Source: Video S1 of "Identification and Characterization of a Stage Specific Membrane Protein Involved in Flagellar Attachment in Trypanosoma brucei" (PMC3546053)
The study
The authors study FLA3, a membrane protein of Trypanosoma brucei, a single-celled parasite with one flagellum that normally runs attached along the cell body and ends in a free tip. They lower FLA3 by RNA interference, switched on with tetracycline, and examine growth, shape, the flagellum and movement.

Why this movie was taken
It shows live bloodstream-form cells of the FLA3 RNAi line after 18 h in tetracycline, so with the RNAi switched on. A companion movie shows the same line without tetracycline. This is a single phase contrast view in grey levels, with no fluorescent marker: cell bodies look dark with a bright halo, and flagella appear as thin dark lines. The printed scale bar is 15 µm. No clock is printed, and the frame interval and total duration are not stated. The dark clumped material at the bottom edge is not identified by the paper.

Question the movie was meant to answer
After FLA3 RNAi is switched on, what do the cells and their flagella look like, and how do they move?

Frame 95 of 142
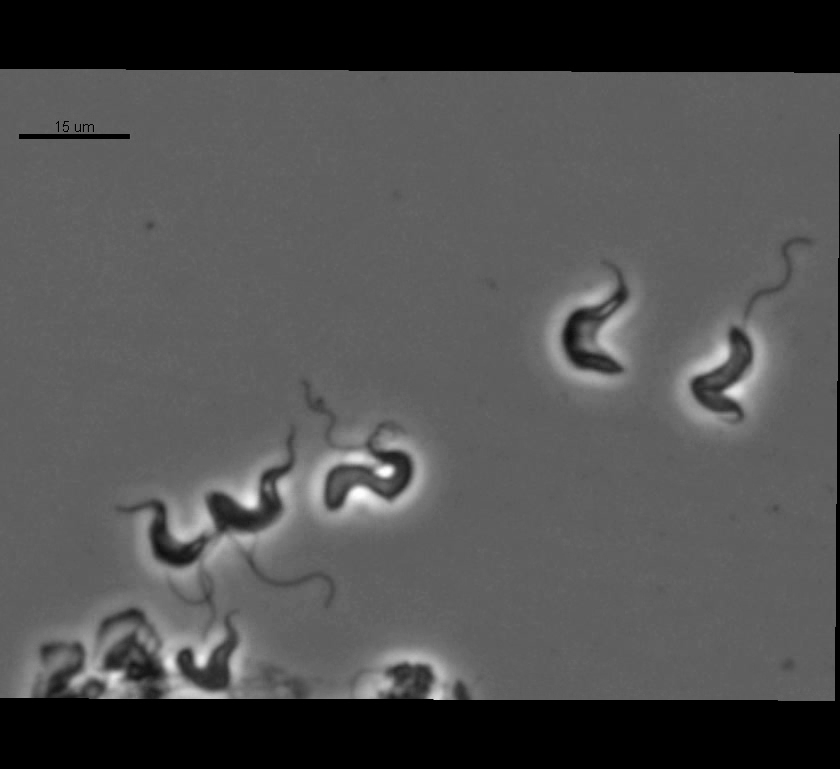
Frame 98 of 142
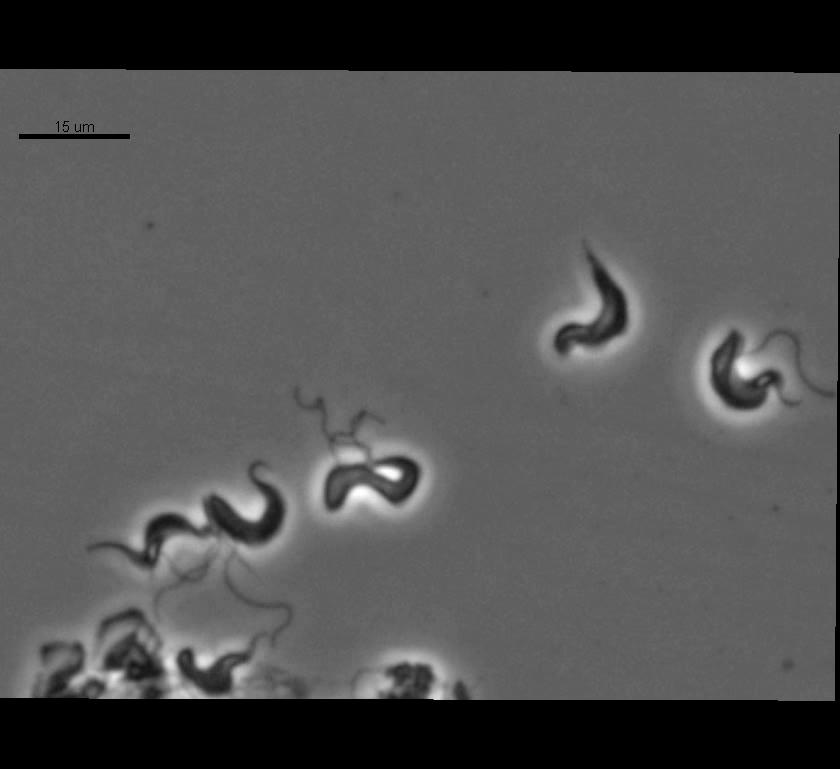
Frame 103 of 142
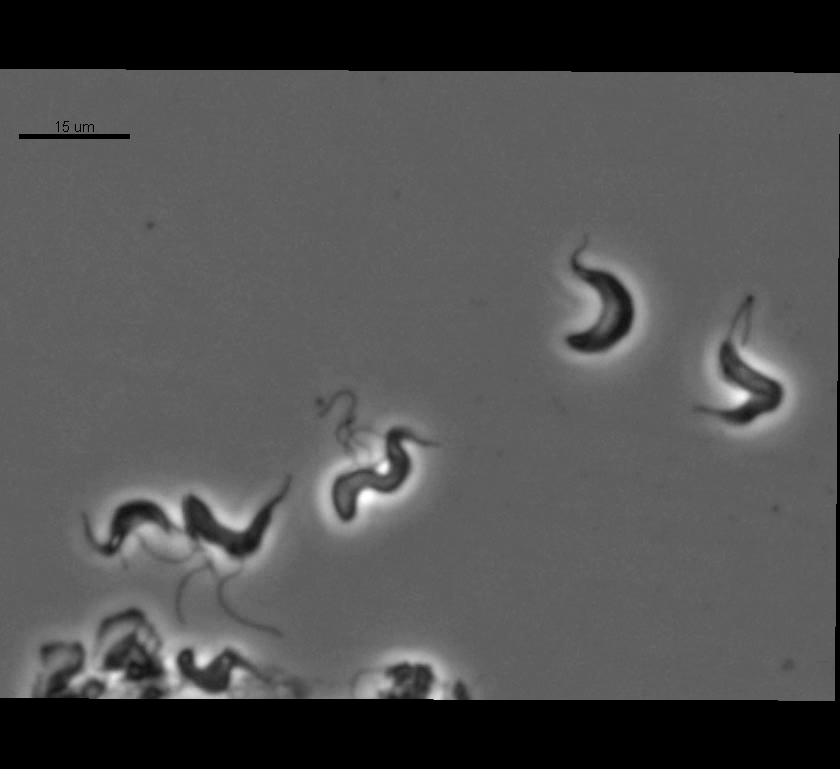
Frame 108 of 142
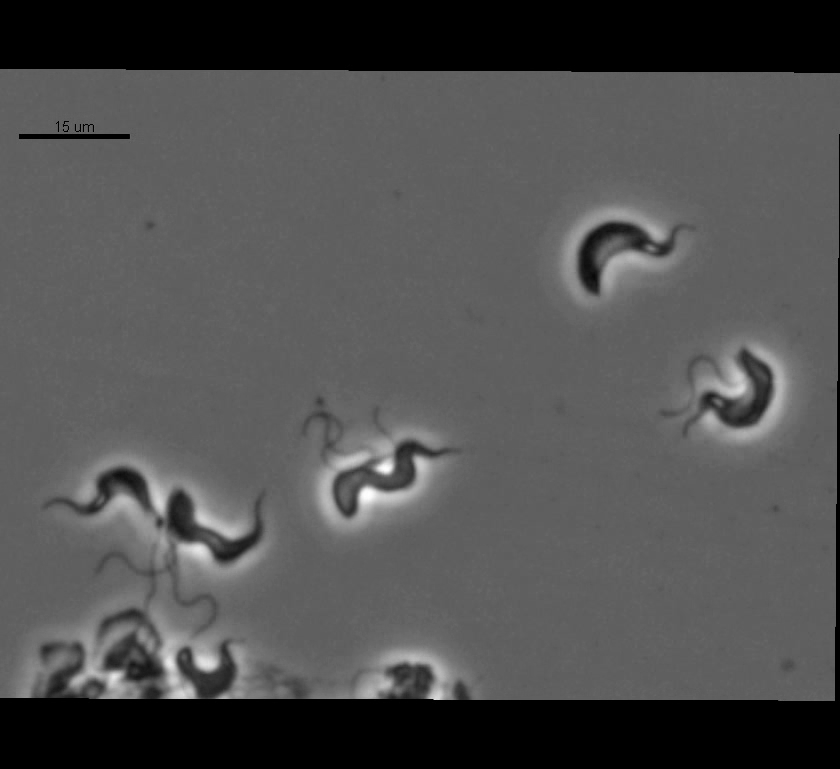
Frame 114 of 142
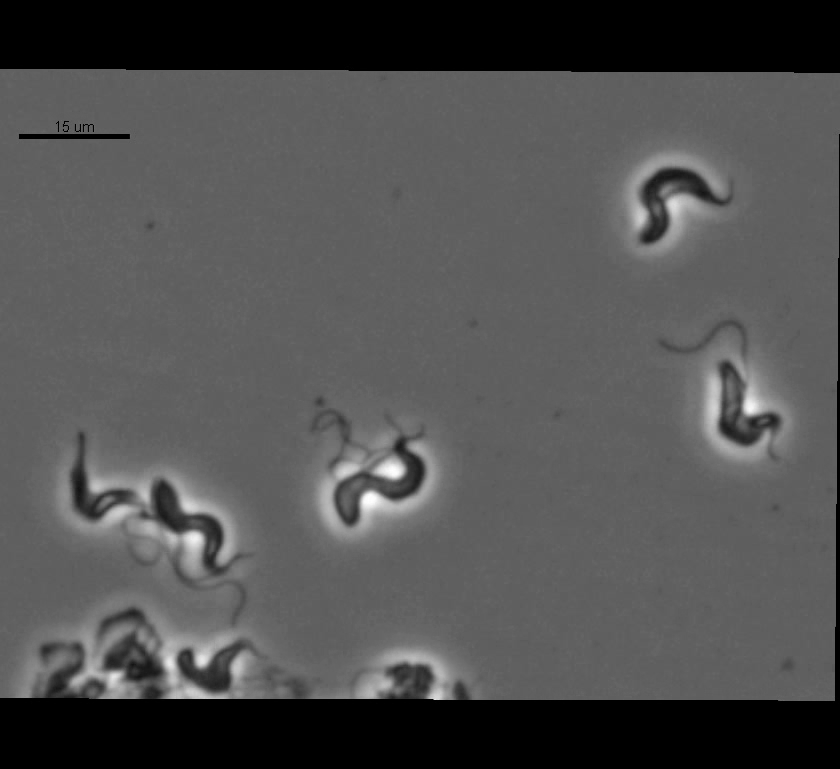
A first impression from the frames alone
A flagellum may span the body's bend like a bowstring, held at both ends but loose in between. Seen: in frames 93, 101, 108, 109, 113 and 114 a thin line crosses the bright concavity of the body, from mid-flank toward the anterior bend, and returns as the body flexes. The notes do not explain it. Inference: it could be an old flagellum peeling away in the middle, or a new one whose shaft is detached while its distal end is still held. Published work describes the new flagellum tip of bloodstream forms sitting in a groove at the old attachment zone. If that tip hold survives FLA3 loss, tip anchoring and lateral adhesion would be separable. A free flagellum overlapping the body is the main alternative.

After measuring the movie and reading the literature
A stiff, free-ended spike, not a bowstring
In one FLA3-depleted trypanosome, the thin line crossing the body's bend is not a flagellum held at both ends but a nearly straight process of about 4 to 8 µm, rooted on the flank and free at its tip in many other frames; what it is made of is untested.

What this line is made of cannot be tested here: there is no label or EM of this cell, and it is one cell of five followed. What can be tested is whether it is held at both ends, and that came out against the first reader.

Bloodstream trypanosomes losing FLA3 cannot attach new flagella and fail to divide; by 18 h about 70% have more than two nuclei (Fig 4D). The first reader saw a line across the bend of one such cell and proposed a flagellum anchored at base and tip, loose between.

The line is real and crosses the concavity in most of frames 91-114, and again around 2-4, 59-67 and 71-73. But in three intervals, 44-58, 81-91 and 119-135, a line from the same flank site stands clear of the body with a free end. That is the first reader's own refuting condition. The bowstring appears when the anterior bend meets the tip in projection.

The free-standing line is nearly straight in 21 of 21 traced frames: median chord-to-arc ratio 0.98, against 0.74 for 12 stretches of beating flagella, though one flagellum stretch was also nearly straight. Endpoints were picked by hand. It is about 4-8 µm long and usually darker at its base, partly because of the halo. It turns with the cell, keeping its angle to the posterior axis (SD 10°), but also nearly keeping its angle to the anterior bend (SD 12°), so which half carries it is open. Beating flagella lie apart from it in several frames.

Against this reading: the line is lost among flagella in about 9-41, reduced to a bundle in 68-70 and not seen in 74-78. That it is one structure throughout is inferred.

I favour, weakly (about 45%), a drawn-out cell-body tip from failed division. A short flagellum that does not beat is close behind (about 33%). The SEM in Fig S5 shows no such spike, which counts against the favoured view.

It was not found in sampled frames of the uninduced movie or the right-hand cell and swimmer; the paired cells are too covered to judge. The passages and induced-cell figures of the paper do not describe it. The nearest paper opened, PMC4406125, reports new flagella attached distally with a proximal loop after FLA1 or FAZ5 RNAi, so the original idea would have been a known kind. Only the straight, free-ended process remains unreported, as a single-cell curiosity worth one labelling experiment.

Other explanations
1. Short or growing flagellum that does not beat (about 33%). For: flagellum-like thickness, root near where flagella emerge, multiple flagella made by this cell. Against: 21 of 21 traces nearly straight beside beating neighbours. The paper says detached flagella beat rapidly but reports no count of exceptions.

2. Membrane tube or other thread (about 10%). For: thin, faint tip. Against: keeps its angle to the thrashing body.

3. Flagellum held at base and tip, the original reading (about 5%). For: frames 91-114 look so, and a tip that attaches only at times is not strictly excluded. Against: free tip in three intervals with similar site, direction and straightness.

4. Overlapping beating flagella (about 5%). They explain a second line in 101, 111 and 114, and possibly the line in tangled frames, but not frames where both appear apart: 46, 88, 110, 119-121, 131-134.

5. Halo edge (about 2%). Against: the line runs past the halo (44-46, 88, 131-134).

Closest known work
Nearest: PMC4406125 (passages opened). FLA1 or FAZ5 RNAi leaves the new flagellum attached only at its distal end with a proximal loop. Same: partial attachment, so the original bowstring idea is already a known kind. Differs: here the tip is free and the line is straight. What is left as new is only the straight, non-beating, free-ended process, in one cell.

PMC4827413 (passages opened): review repeating that loop result.
PMC3860315 and PMC9826329 (passages opened): groove holding the new flagellum tip in bloodstream forms, and proteins whose loss frees it; no spike in passages read.
PMC4159584 (passages opened): normal bloodstream cytokinesis and new anterior end; cells with attached flagella.
PMC10551704 (passages opened): KIN-E RNAi bloodstream cells with beating detached flagella; no spike in passages read; its figures and movies were not viewed.
PMC4541047 and PMC12831198 (passages opened): detachment after FLAM3 or FLA-protein loss; no spike in passages read.
PMC3546053: source.

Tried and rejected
Two-ended tether: rejected by the free tip in three intervals. Halo edge: line extends past the halo. Single overlapping beating flagellum: both seen apart. Repeated frames: none. Orientation as proof that the posterior half carries the spike: not decisive, r 0.96 versus 0.94. Following it through every frame: failed in about 9-41, 68-70 and 74-78. Second example among other cells or in S2: none found. Nine paper searches gave no description of such a spike, limited to open titles and abstracts.

